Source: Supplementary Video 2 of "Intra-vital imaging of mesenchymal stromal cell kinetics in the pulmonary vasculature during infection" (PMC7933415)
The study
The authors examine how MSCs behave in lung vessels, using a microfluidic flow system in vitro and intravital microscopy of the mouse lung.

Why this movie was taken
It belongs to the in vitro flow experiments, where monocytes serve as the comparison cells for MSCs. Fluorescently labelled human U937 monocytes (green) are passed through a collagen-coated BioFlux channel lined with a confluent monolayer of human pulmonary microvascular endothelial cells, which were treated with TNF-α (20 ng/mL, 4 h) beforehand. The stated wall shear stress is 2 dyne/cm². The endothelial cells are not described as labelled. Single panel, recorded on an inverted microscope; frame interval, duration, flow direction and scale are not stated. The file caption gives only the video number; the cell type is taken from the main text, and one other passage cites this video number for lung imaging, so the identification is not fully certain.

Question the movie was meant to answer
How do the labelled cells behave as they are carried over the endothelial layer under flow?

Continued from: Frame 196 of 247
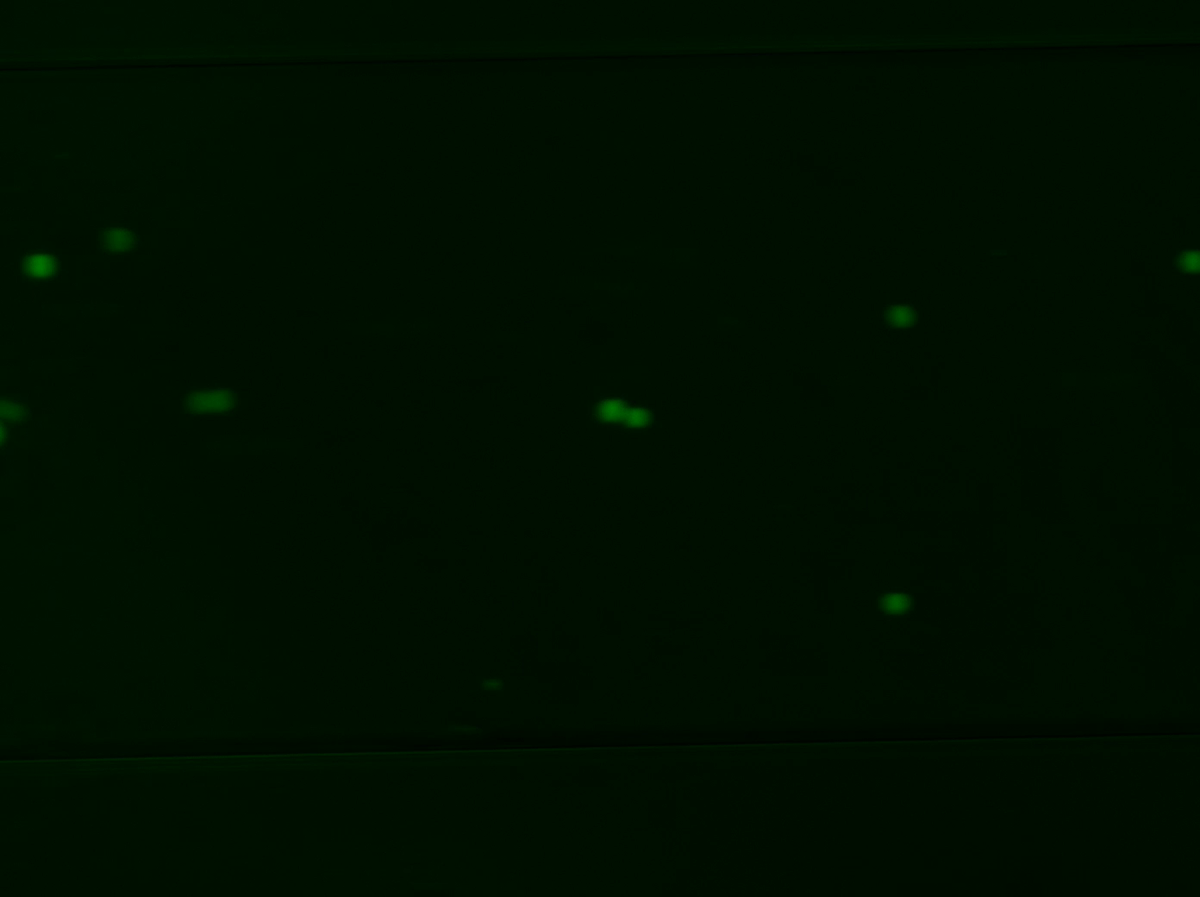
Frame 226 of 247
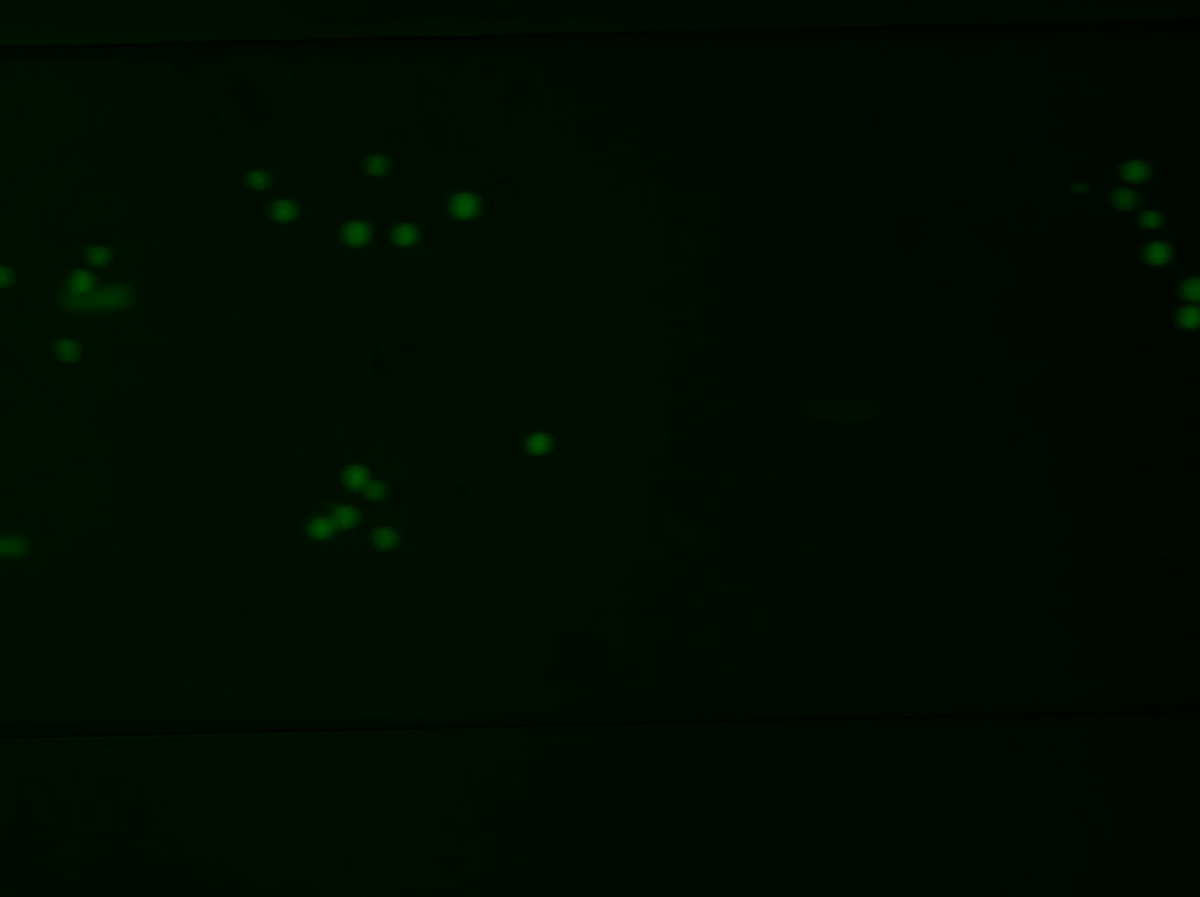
The bound monocytes continue to hold, and the survey reaches another dense patch: groups of four, six and five plus a single lie within about nineteen cell diameters of channel. That is about as crowded as the cluster at frames 30 to 60, with bare stretches between the two. Each group keeps its membership and spacing as it comes into fuller view. The changes in density could reflect uneven endothelial activation, help from cells already bound, or where cells happened to settle; no capture was seen.

Contact with bound cells slows free cells without capturing them. At frames 207 to 209 a monocyte comes up directly behind a single bound cell and passes it at only about 4.3 to 4.8 diameters per frame, then moves on at about 7. It may have travelled low and been lifted over its neighbour into faster flow, or been tethered very briefly. The bound cell stays put. At frame 221 another free monocyte skims the five-cell group, its streak tilted about ten degrees from the channel axis, probably steered by flow around the bound cells and so travelling low. By frame 226 it has gone and the same five remain. Another free cell now brushes the four-cell group, its outcome still open.

After about twenty bare diameters, six monocytes enter in an oblique chain across the flow. This again suggests an adhesive patch more than flow-aligned secondary capture, but their arrest is unconfirmed.

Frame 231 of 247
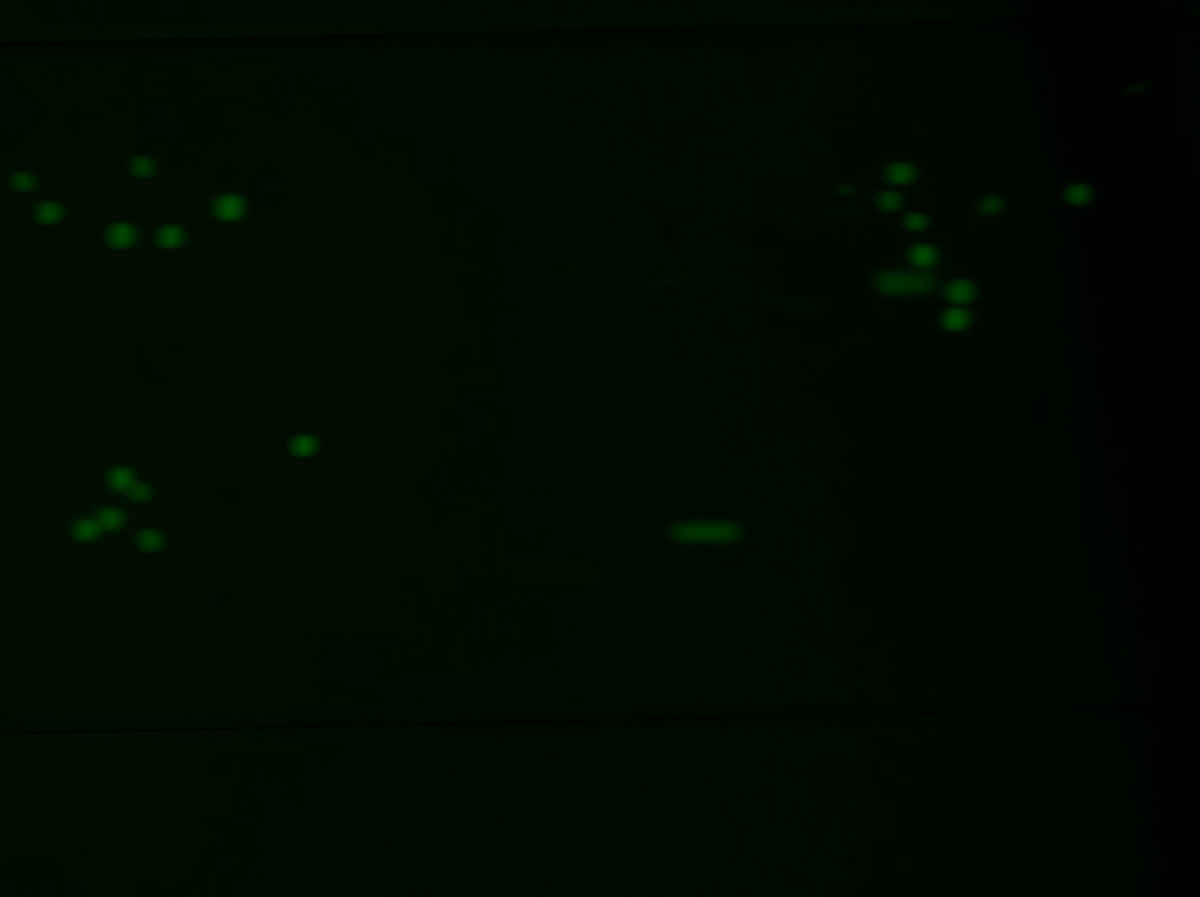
A free monocyte meets bound cells and again escapes capture, the same slow-then-recover pattern seen earlier beside a group and a single cell. Moving at about 7 cell diameters per frame relative to the endothelium, it meets the edge of the five-cell group at frame 228. There its streak shortens and tilts, and its speed dips to roughly 5.5 to 6 before recovering to about 7. Its path bows around the group by about a third of a diameter. The other free cell does not slow at that moment, so timing is not the cause. A glancing collision, slower flow close to the bound cells or a very brief tether could each explain the dip. All five bound cells keep their places.

The free cell brushing the four-cell group at frame 226 passed without stopping. It slows modestly, from nearly 8 to about 6.5 diameters per frame, as it now reaches the oblique chain, so capture there remains open. All six chain members are confirmed as arrested: they shift about eight diameters with the upstream groups, without measurable slip. Two more singles beyond them also hold.

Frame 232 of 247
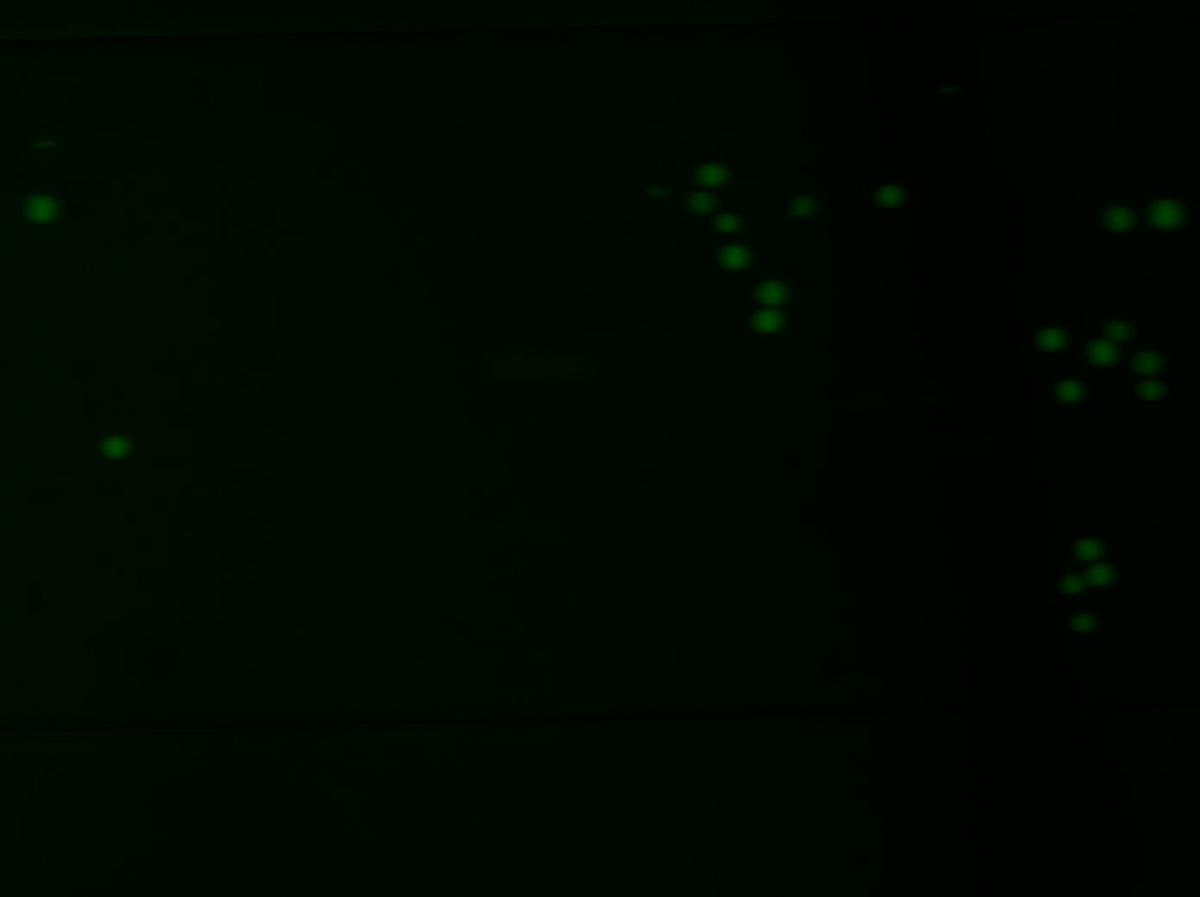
The oblique chain does not capture the monocyte that was brushing it. The same six members remain, with no seventh where that cell would have stopped. They shift with both singles beyond them, two upstream cells and a small fixed speck by just over six cell diameters, without measurable slip. That is about four times the recent average step of the survey, so more time has probably passed than one frame suggests. At their earlier speeds, both free monocytes would have been carried out of view, so whether the brushing cell tethered briefly is unknown. Only faint, long streaks now mark free cells, probably above the endothelium.

Downstream, twelve more round monocytes appear in groups of two, six and four, probably already bound. If so, with the chain and singles they make about twenty cells within sixteen diameters, denser than the stretch at frame 226. That favours a broad region of adhesive endothelium or accumulation along the flow path. Because this area was hidden a frame ago, recent capture there cannot be excluded.

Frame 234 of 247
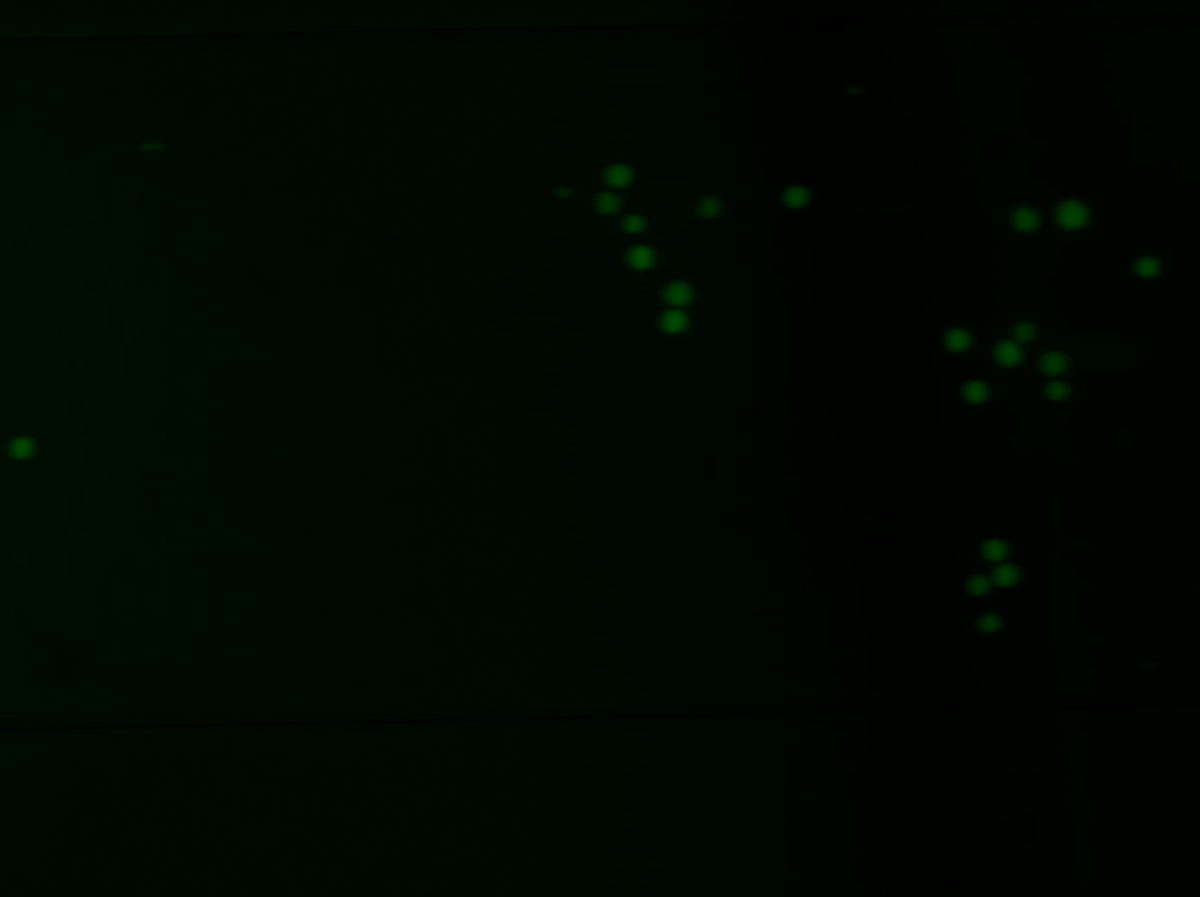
The twelve monocytes first seen at frame 232 are firmly arrested. The pair, the six-cell group and the four-cell group all shift about three cell diameters with the oblique chain, its neighbouring singles and two fixed specks, without measurable slip. This confirms the dense stretch as bound cells, though not when or how they were caught. A further single entering downstream keeps pace with them over one step, extending the patch.

Flow still carries free material past it. A faint, long-streaked monocyte averages about 11 diameters per frame relative to the endothelium, among the fastest tracked, and its line of travel crosses the six-cell group between frames 233 and 234. It neither slows nor displaces a member, so it almost certainly passed high above. Upstream, a thin body moves at only about 3.4, steadily and without pausing. Its slimness suggests a cell fragment, probably carried low or slowed near the side wall, rather than a rolling monocyte.

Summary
TNF-α-treated endothelium is known to display selectins and integrin ligands that can slow and hold monocytes, while shear drags on every bound cell. Here the labelled cells, probably U937 monocytes, fell into two states: round cells held fast on the channel floor, and free cells streaming past. From frames 1 to 19 the view was still, and bound cells kept their positions. From frame 20 the view moved along the channel, mostly as a downstream survey with occasional short skips in time. About a hundred bound cells kept their places on the endothelium, showing firm arrest without measurable rolling. Free monocytes mostly travelled at about 5 to 11 cell diameters per frame, consistent with faster flow farther from the wall; thin bodies, probably fragments, moved slower. Many crossed bound cells in the image unslowed (for example frames 108 and 171), but others that grazed bound cells slowed and then recovered (frames 9, 18, 208, 228 and 240 to 241). Arrest was patchy: dense at frames 30 to 60, thinner to almost bare by 153, denser around 164 to 170, sparse at 196, and densest from 232 to the end. No capture or detachment was seen. Real durations are unknown.

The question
The movie answers the question partly. Labelled cells either pass over the endothelium without stopping or are already firmly arrested and round, without clear spreading or crawling. Frames 1 to 19 show arrest most directly; the constant spacing of groups at frames 85, 166 and 234 confirms it elsewhere. Free cells show a weak interaction with bound ones: their steps past a bound cell averaged about 8% slower than their other steps, and about a fifth of those steps fell by more than 15%, against about 1% elsewhere. How arrest begins remains unanswered, because no cell was seen to tether, roll and stop, and the moving view followed each stretch only briefly. The bonds are unlabelled, there is no untreated endothelium or MSC comparison here, and the cells' identity is not fully certain.

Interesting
First, bound cells cluster in patches separated by bare stretches, with no steady rise downstream: the first dense patch lies near the start of the survey. Oblique chains and rows across the flow (frames 98, 234), some beside dark folds in the floor, suggest uneven endothelial adhesiveness, though arrival as aggregates or cell-assisted capture could contribute. The pattern is clear; its cause is uncertain. Staining VCAM-1 and E-selectin, and mapping them and the folds against arrest sites, would help separate these.

Second, free cells that graze bound ones slow and then recover. One passed a bound single at about 4.3 diameters per frame before reaching 7 (frame 208); another dropped from 7.1 to 5.3 at a six-cell group, then left at above 8 (frames 240 to 241). A collision, slower flow beside bound cells or a brief tether could explain the dip. The faster exit fits being lifted over a bound cell: in other work, shear above adherent cells is well above that upstream (PMC3281875). I am fairly sure of the dips, not their cause. Fast imaging with inert beads and selectin or PSGL-1 blockade would test this.

Third, arrested cells stayed round. They may be held by bonds without strong cytoskeletal spreading, or may have been watched too briefly. Confidence is moderate, given motion blur. Long stationary imaging with actin labelling and chemokine addition would test whether they can spread or crawl.

